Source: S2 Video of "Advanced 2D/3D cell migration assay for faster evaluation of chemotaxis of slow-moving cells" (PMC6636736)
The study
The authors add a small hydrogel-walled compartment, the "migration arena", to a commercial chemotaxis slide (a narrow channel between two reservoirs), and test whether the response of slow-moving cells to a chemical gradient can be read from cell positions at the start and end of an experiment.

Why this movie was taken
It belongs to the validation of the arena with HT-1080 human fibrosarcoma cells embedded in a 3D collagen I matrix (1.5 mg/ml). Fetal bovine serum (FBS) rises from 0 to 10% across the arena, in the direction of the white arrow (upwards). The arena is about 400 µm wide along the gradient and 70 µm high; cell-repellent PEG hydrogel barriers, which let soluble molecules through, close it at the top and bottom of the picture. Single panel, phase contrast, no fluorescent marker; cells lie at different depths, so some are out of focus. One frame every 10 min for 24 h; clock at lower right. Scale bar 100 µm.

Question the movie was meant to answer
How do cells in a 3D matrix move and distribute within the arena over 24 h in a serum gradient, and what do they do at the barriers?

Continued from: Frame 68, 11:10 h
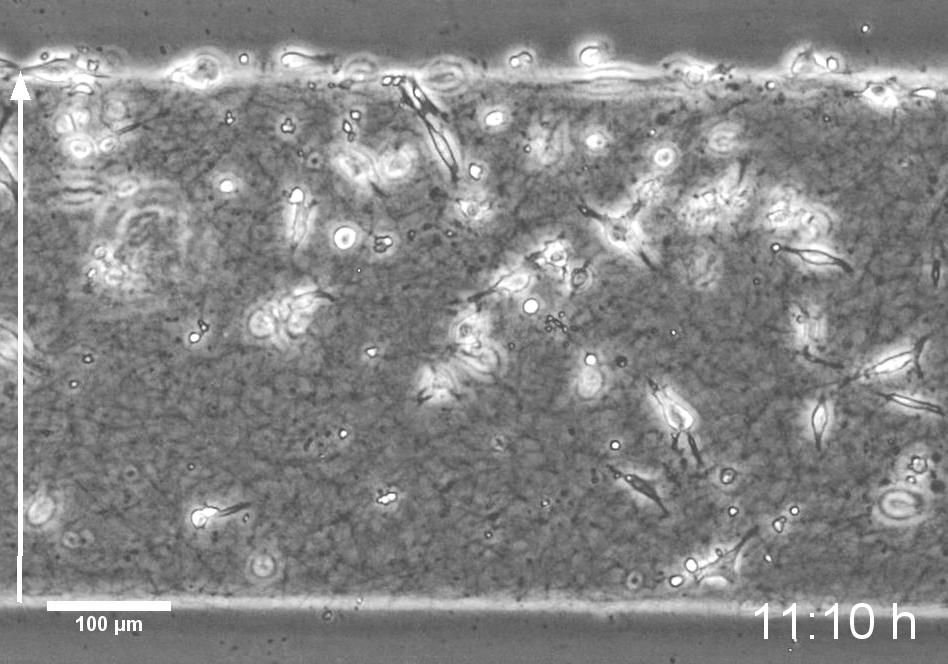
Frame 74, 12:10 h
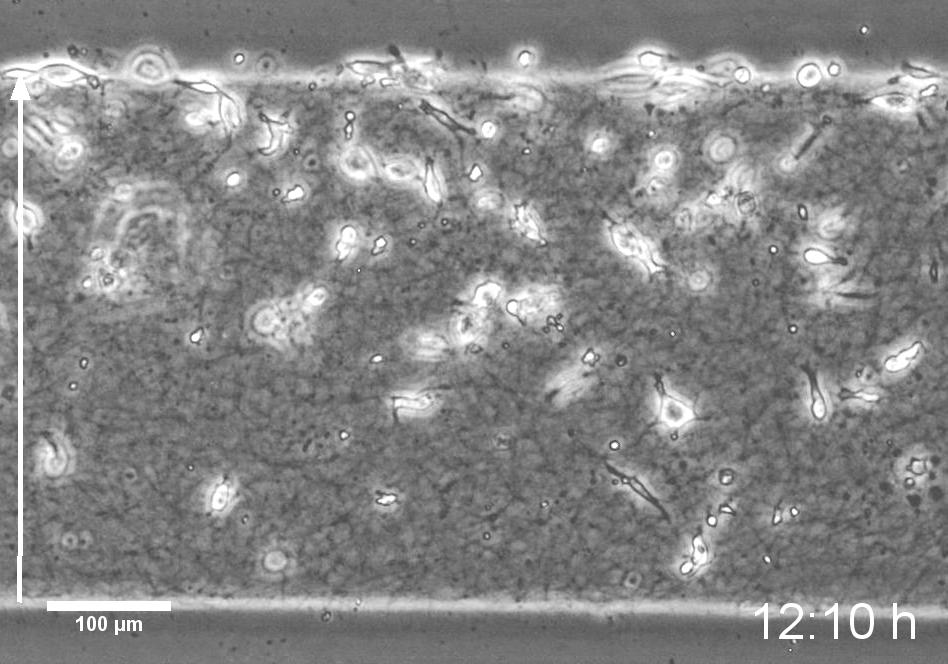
The HT-1080 cell that had rounded by 11:00 in the high-serum half becomes two touching lobes at 11:30, supporting mitosis, and the pair stays compact through 12:10. A cell on the high-serum barrier rounds into a bright ring by about 12:00, so local division may add to the crowding there.

The long cell stretched back from that barrier loses its down-gradient hold between 11:20 and 11:30 and gathers into a compact body near the edge, probably because its far adhesions failed under tension. By 11:40 the shorter cell beside it extends down-gradient instead, and by 12:10 it lies as a spindle about 35 µm inside the collagen. Its tip points toward a thin strand that was already in the matrix, which may guide it. So one neighbour withdraws to the barrier as the other leaves it: the edge is not an absorbing trap.

Some cells still climb: two low-serum cells rise roughly 25 and 40 µm, leaving that barrier without an obvious attached cell. Others only change shape: a mid-arena spindle loses its down-gradient arms around 11:40 and becomes triangular almost in place, while a deep central cell drifts slightly down-gradient. Serum thus seems to bias net movement without fixing polarity.

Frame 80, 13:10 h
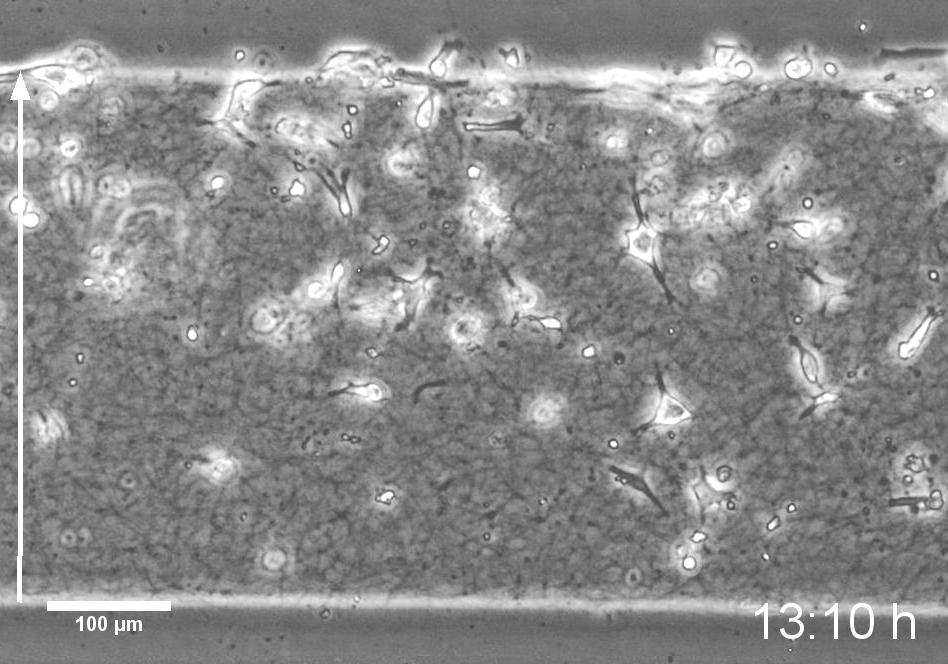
The two HT-1080 lobes in the high-serum half now part as independently migrating daughters, confirming that division. The pair stretches along the gradient with an arm at each end, then separates by 13:00, one daughter moving up-gradient and the other down by roughly 30 µm each. Sharing one serum environment evidently does not give them one direction; opposed traction probably helped pull them apart.

On the high-serum barrier, the bright ring becomes two touching bodies at 12:40, about 40-50 min after rounding. Cells therefore divide at the edge itself, and crowding there is not migration alone.

Elsewhere, climbing continues: a spindle rises about 60 µm until its arm meets the high-serum barrier, and two low-serum cells climb roughly 25 and 35 µm. The low-serum barrier stays bare. The spindle that re-entered the collagen from high serum only shifts sideways, so it is not drawn straight back.

A mid-arena cell moves about 35 µm sideways, uncovering a curved dark strand that was in the same place hours earlier. The strand is therefore not this cell's torn tail; it is probably bundled collagen or old debris. At high serum, a spindle entering from the side lies about 20 µm past the margin, perhaps between hydrogel and slide rather than through the gel.

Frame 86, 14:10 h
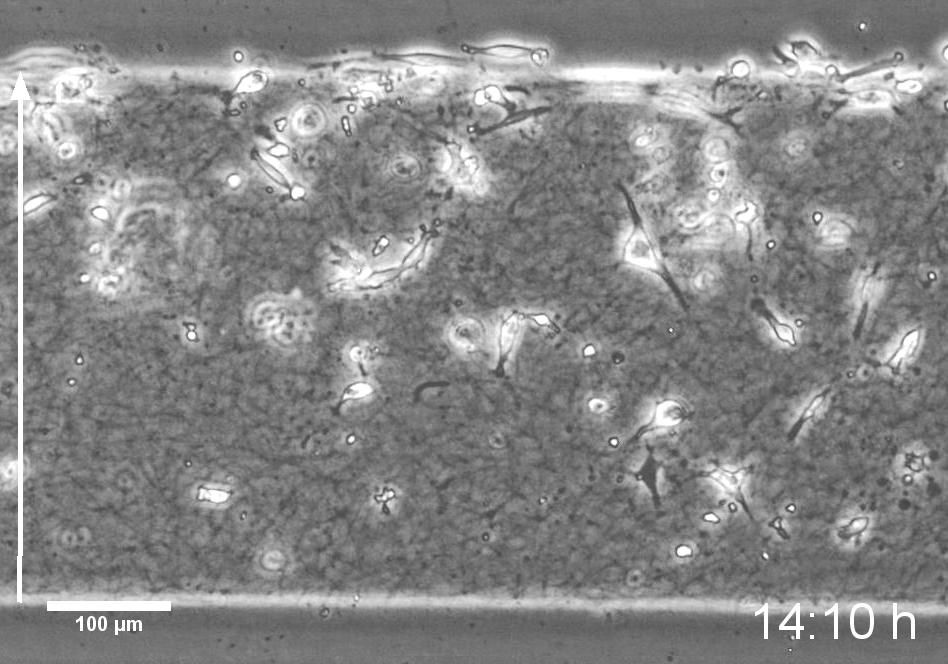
The HT-1080 cells mostly repolarise or wander this hour, so the skew toward high serum persists without a clear further climb. In mid-arena, a many-armed cell gathers by 13:40, then forms a body stretched about 85 µm across the gradient by 14:10. A second outline beside one end suggests that two cells overlap there. Its spindle neighbour crawls roughly 50 µm down-gradient and meets another cell. In the low-serum half, one cell descends about 25 µm, another travels about 50 µm sideways and slightly down, and a deep one drifts about 40 µm sideways. Against this, a spindle climbs diagonally by roughly 40 µm.

The high-serum barrier still gathers cells. The daughters born on it flatten into two spindles along the edge by about 13:20, so division there yields resident cells. A cell bridging collagen and edge flattens along it by 13:30, and others lie end to end just past the margin. Yet a branched body shows below it from 13:50, reaching back into the matrix. The low-serum barrier stays bare.

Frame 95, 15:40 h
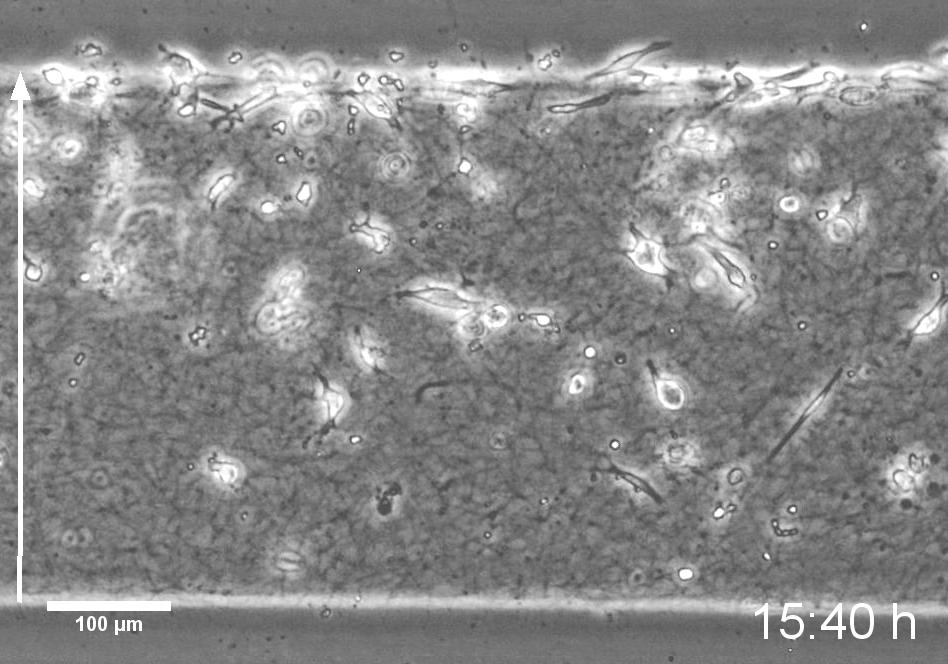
The HT-1080 cells resume net climbing toward serum, and the skew strengthens slightly: an almost unbroken row now lines the high-serum barrier, while the low-serum edge stays bare. Just below high serum, a cell stretches arms up-gradient at 14:20, its body follows by 14:40, and it nears the barrier by 15:40, roughly 45 µm higher, as if adhesions at the front anchor the pull. A low-serum cell climbs diagonally by about 50 µm. Some cells protrude about 25 µm past the high-serum margin, without clear gel entry.

The stretched mid-arena body resolves by 14:40 into a spindle and a compact cell, which later drifts down-gradient to a deep neighbour.

A small compact body in the low-serum half, fixed in place since the start, blebs and collapses into dark fragments by 15:10, so it probably dies. Loss of cells here adds to the skew without any migration.

Polarity still changes locally. A triangular cell withdraws both long arms almost in place, while a rounded cell swaps a down-gradient arm for an up-gradient one. Two spindles meet end to end around 15:00, then separate, possibly through contact inhibition; one remains about 90 µm long.

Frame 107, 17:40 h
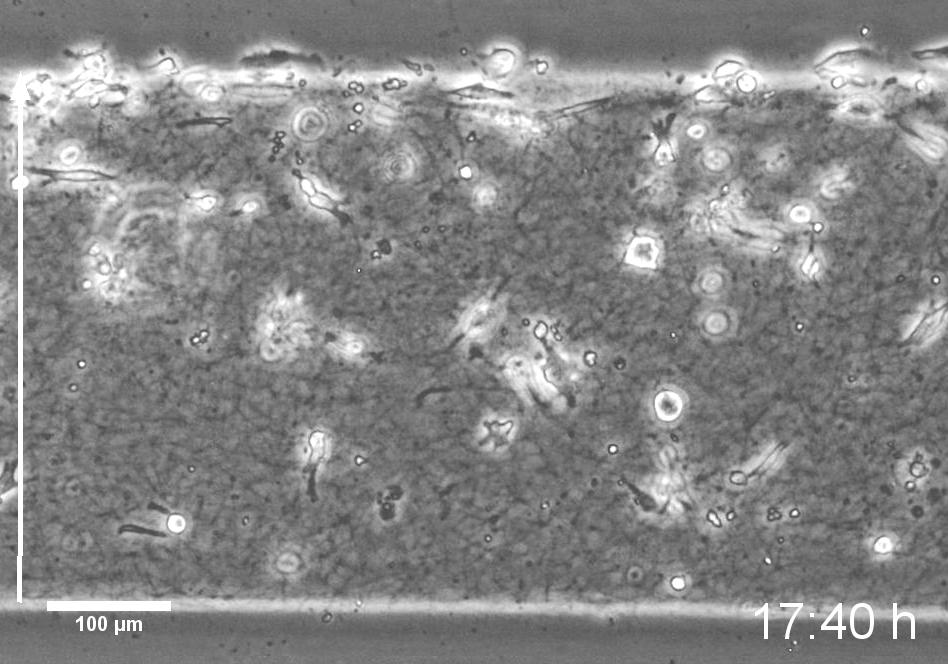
The HT-1080 cells in the low-serum half mostly lose ground this interval, which fits a weakly biased random walk. One cell descends about 40 µm while alternating between rounded and stretched forms, and a forked cell nearer mid-arena descends about 35 µm with its arm pointing down-gradient. A compact cell just below the deep central group moves obliquely about 35 µm down-gradient by 17:40, and the long spindle slides about 40 µm along its own oblique axis and shortens. None reaches the low-serum barrier, which stays bare. The gradient may be weakening, but so few tracks cannot show it.

Near high serum, a cell leaves a cluster and climbs about 55 µm after 16:20, its arms reaching toward the barrier by 17:40. Deep round cells beside its path hardly move from 16:40, so similar serum does not mobilise every cell. The barrier row stays about as full as before, and more bodies lie just past the margin, without clear deep entry.

The cell with one up-gradient arm holds its place, withdraws the arm after 17:00 and becomes a smooth, bright ring, probably entering mitosis.

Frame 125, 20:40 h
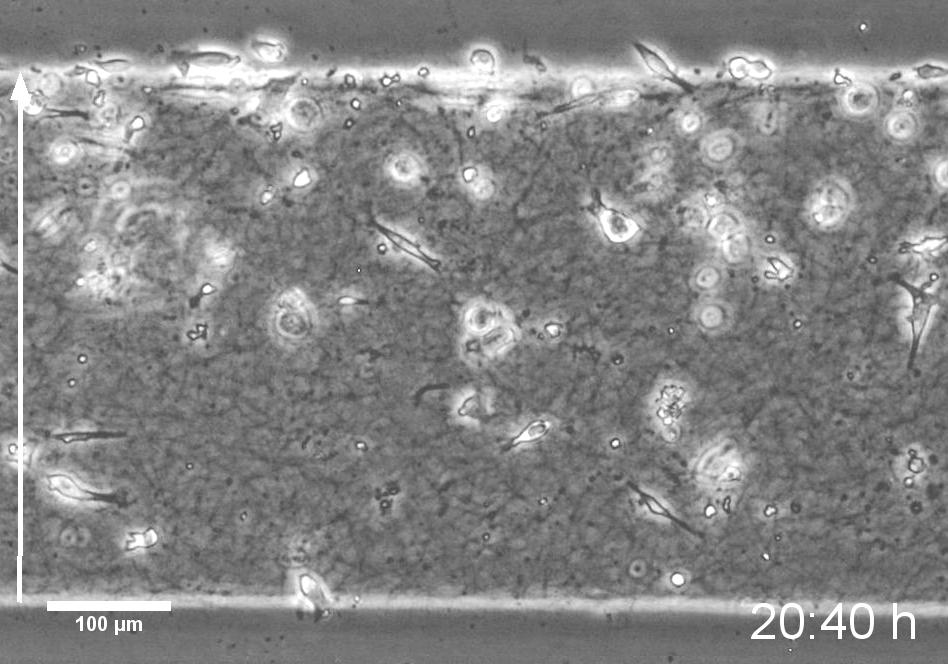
The HT-1080 population keeps its high-serum skew, but one cell now reaches the long-bare low-serum barrier, so serum still does not dictate individual direction. This cell, the forked one already descending, alternates between forked, compact and spindle forms, travels roughly 110 µm down-gradient, touches the barrier end-on by 20:10 and overlaps it by 20:40. Another high-serum-half spindle moves about 80 µm diagonally down-gradient by 18:40, then mostly pivots in place. In contrast, the cell reaching toward high serum arrives by 18:40, and probably the same cell leans past the margin until 20:40, perhaps along a sloping wall.

The smooth ring I read as entering mitosis stays round until 18:50, becomes two-lobed at about 19:00, and is a granular, blebbed cluster from 19:30, so it probably died during or soon after an attempted division; rounding before death would also fit. It spent over an hour round, longer than the roughly 50 min of earlier dividing cells.

In the high-serum half, a cell stretches about 80 µm across the gradient at 18:40, then is compact by 19:10, probably after adhesions released. The neighbouring deep round cells stay put, perhaps unable to grip or deform the matrix.

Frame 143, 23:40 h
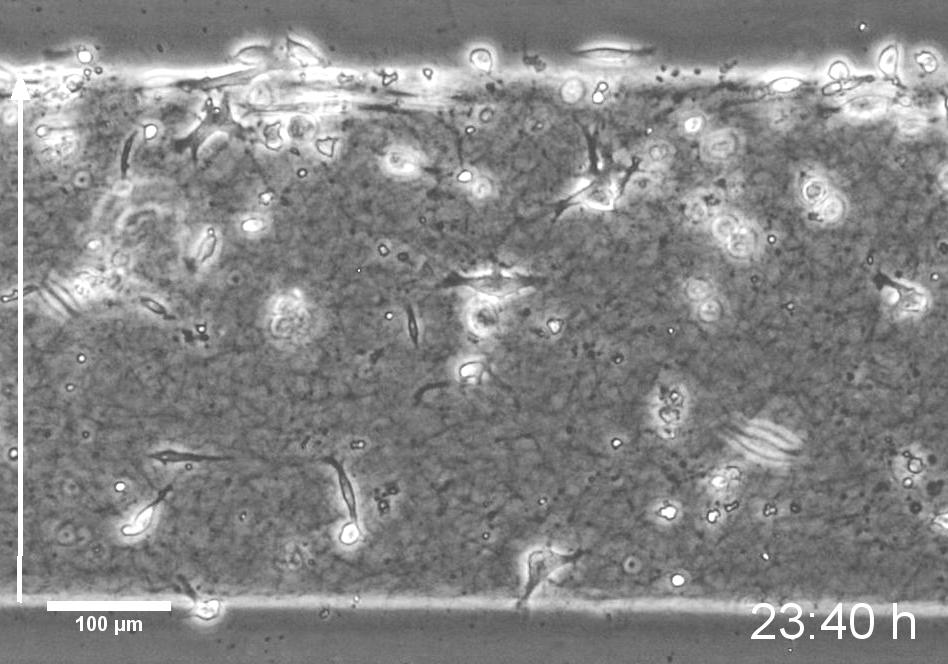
The HT-1080 cells near the end of the assay still crowd the high-serum barrier, yet individual tracks run both ways, supporting a biased random walk. One low-serum cell descends about 115 µm behind a long arm until it touches that barrier by 23:40. The cell already there moves about 90 µm along the edge after 21:40. Another travels roughly 220 µm, mostly across the gradient, turns back near the barrier and points an arm up-gradient. Robust motility at low serum suggests that serum biases movement rather than permits it.

In mid-arena, probably one cell climbs about 75 µm between 22:10 and 23:10. A high-serum-half cell grows several up-gradient arms while its body advances only 25-30 µm, probably as adhesions compete. At high serum, a branched cell reaches back into the collagen, while the leaning spindle lies wholly past the margin by 23:40.

Some deep round cells I called immobile elongate and round again, so they can deform. The blebbed cluster stays put, supporting death.

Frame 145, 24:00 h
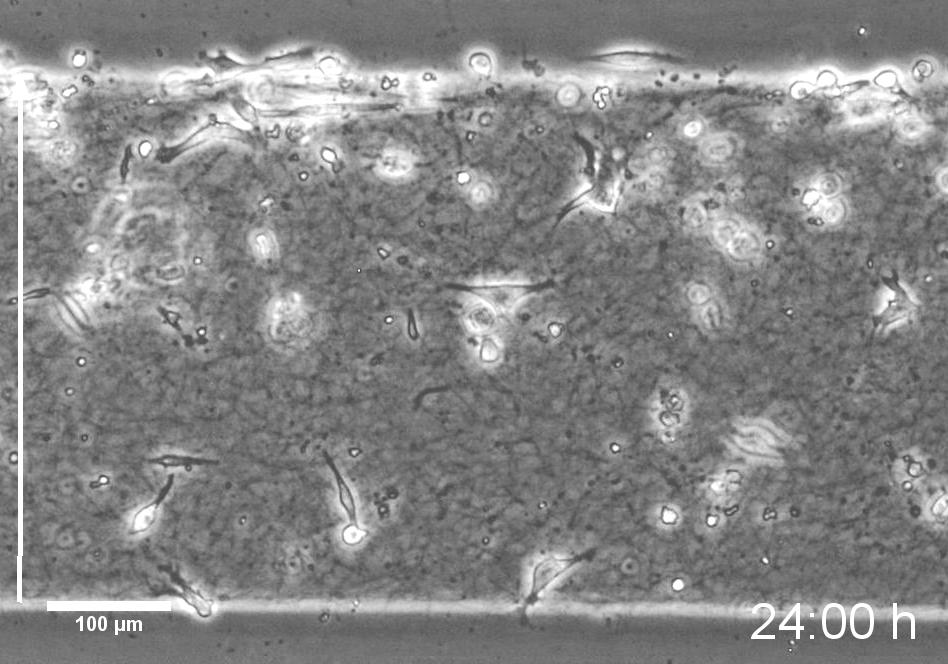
The HT-1080 population ends the 24 h assay skewed toward high serum, while individual cells still choose direction through local contests between arms. In mid-arena, a compact cell climbs about 20 µm to meet its neighbours, moving clear of the curved strand that has lain there since the first hours and is therefore matrix or debris rather than an arm. Two cells at the low-serum barrier point arms back into the collagen, one stretching into a spindle, so neither is trapped there.

Near high serum, the branched cell drops several arms and becomes an arch with one limb reaching down-gradient, while the many-armed cell loses a side arm with its body almost in place, probably as weaker adhesions fail. A small spindle rounds by 23:50 and re-extends by 24:00. Past the margin, the leaning spindle slides roughly 20 µm along the hydrogel, so it remains motile.

Biased random migration fits best, but division, death, cells entering from the side and the lack of a uniform-serum comparison here leave the strength of chemotaxis open.

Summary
HT-1080 cells move through collagen by contests between arms: protrusions grip fibres, the body is hauled toward the firmest hold, and tails release, often abruptly (an 80 µm arm vanished between 05:00 and 05:10). Integrin adhesion and actomyosin pulling are known from other work, as is the need for MT1-MMP when these cells invade collagen (PMC1762019); no molecules are labelled here.

At 00:00 cells occupy the whole arena without shared polarity. Single cells climb, descend and turn throughout, but the population shifts early: the low-serum half's share of cell-covered area falls from about 45% to 36% by 04:00-06:00, then slowly to about 31% by 15:00, and changes little after that. The high-serum edge fills in step, from about a quarter covered at the start to half by 03:00, two-thirds by 06:00 and about 85% from 10:30 onward. Covered area also depends on spreading and focus, so these are not cell counts. Late descents bring cells back to the low-serum barrier from 20:10, with two there at 24:00, although the high-serum skew remains. Cells divide throughout (for example 01:20, 06:40, 11:30, and 12:40 on the high-serum barrier itself). A low-serum body fragments by 15:10, and a rounded cell probably dies around attempted division (19:00-19:30).

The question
The movie answers this partly. Cells move as individuals, with frequent turns, and end skewed toward high serum: compare 00:00 with 06:00, 10:00 and 24:00. Most of the shift comes in the first six hours. At either barrier they stop advancing, flatten, crawl along the edge, or turn back into collagen. The pile-up at high serum, with a mostly bare opposite edge, favours biased random migration over purely random motion plus trapping. The low-serum edge releases cells too, and still supports fast crawling. But division at the edge, death at low serum, side entry and faster or slower movement at different serum levels could all shape the distribution, and no uniform-serum control is shown. The strength of chemotaxis therefore remains open.

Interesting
1. Cells can leave pieces behind. Between 05:50 and 07:20 a very long cell's tail thinned to beads, and a segment of about 40 µm stayed in the matrix as the body gathered. Its far end later moved and rounded, so it could be torn cytoplasm or a second cell. The loss of continuity is clear, the identity is not. A nuclear marker with membrane dye would decide, and show whether later cells follow such remnants. A curved mid-arena strand is a different case: it lay there from the first hours to 24:00.

2. Sister cells left one division in opposite directions (12:10-13:10). Division may reset polarity, or mutual traction along the spindle axis may override serum. The separation is clear, the cause a guess. Tracking many sister pairs in gradient and uniform serum, with a Golgi or centrosome marker, would test it.

3. Some cells lie past the high-serum margin, and one slid along it at 23:40-24:00. They may exploit a sloping wall or a gap between hydrogel and slide. Their position is fairly certain, their route is not. Confocal stacks with labelled hydrogel and cells would decide, and matter for counting cells at the edge.

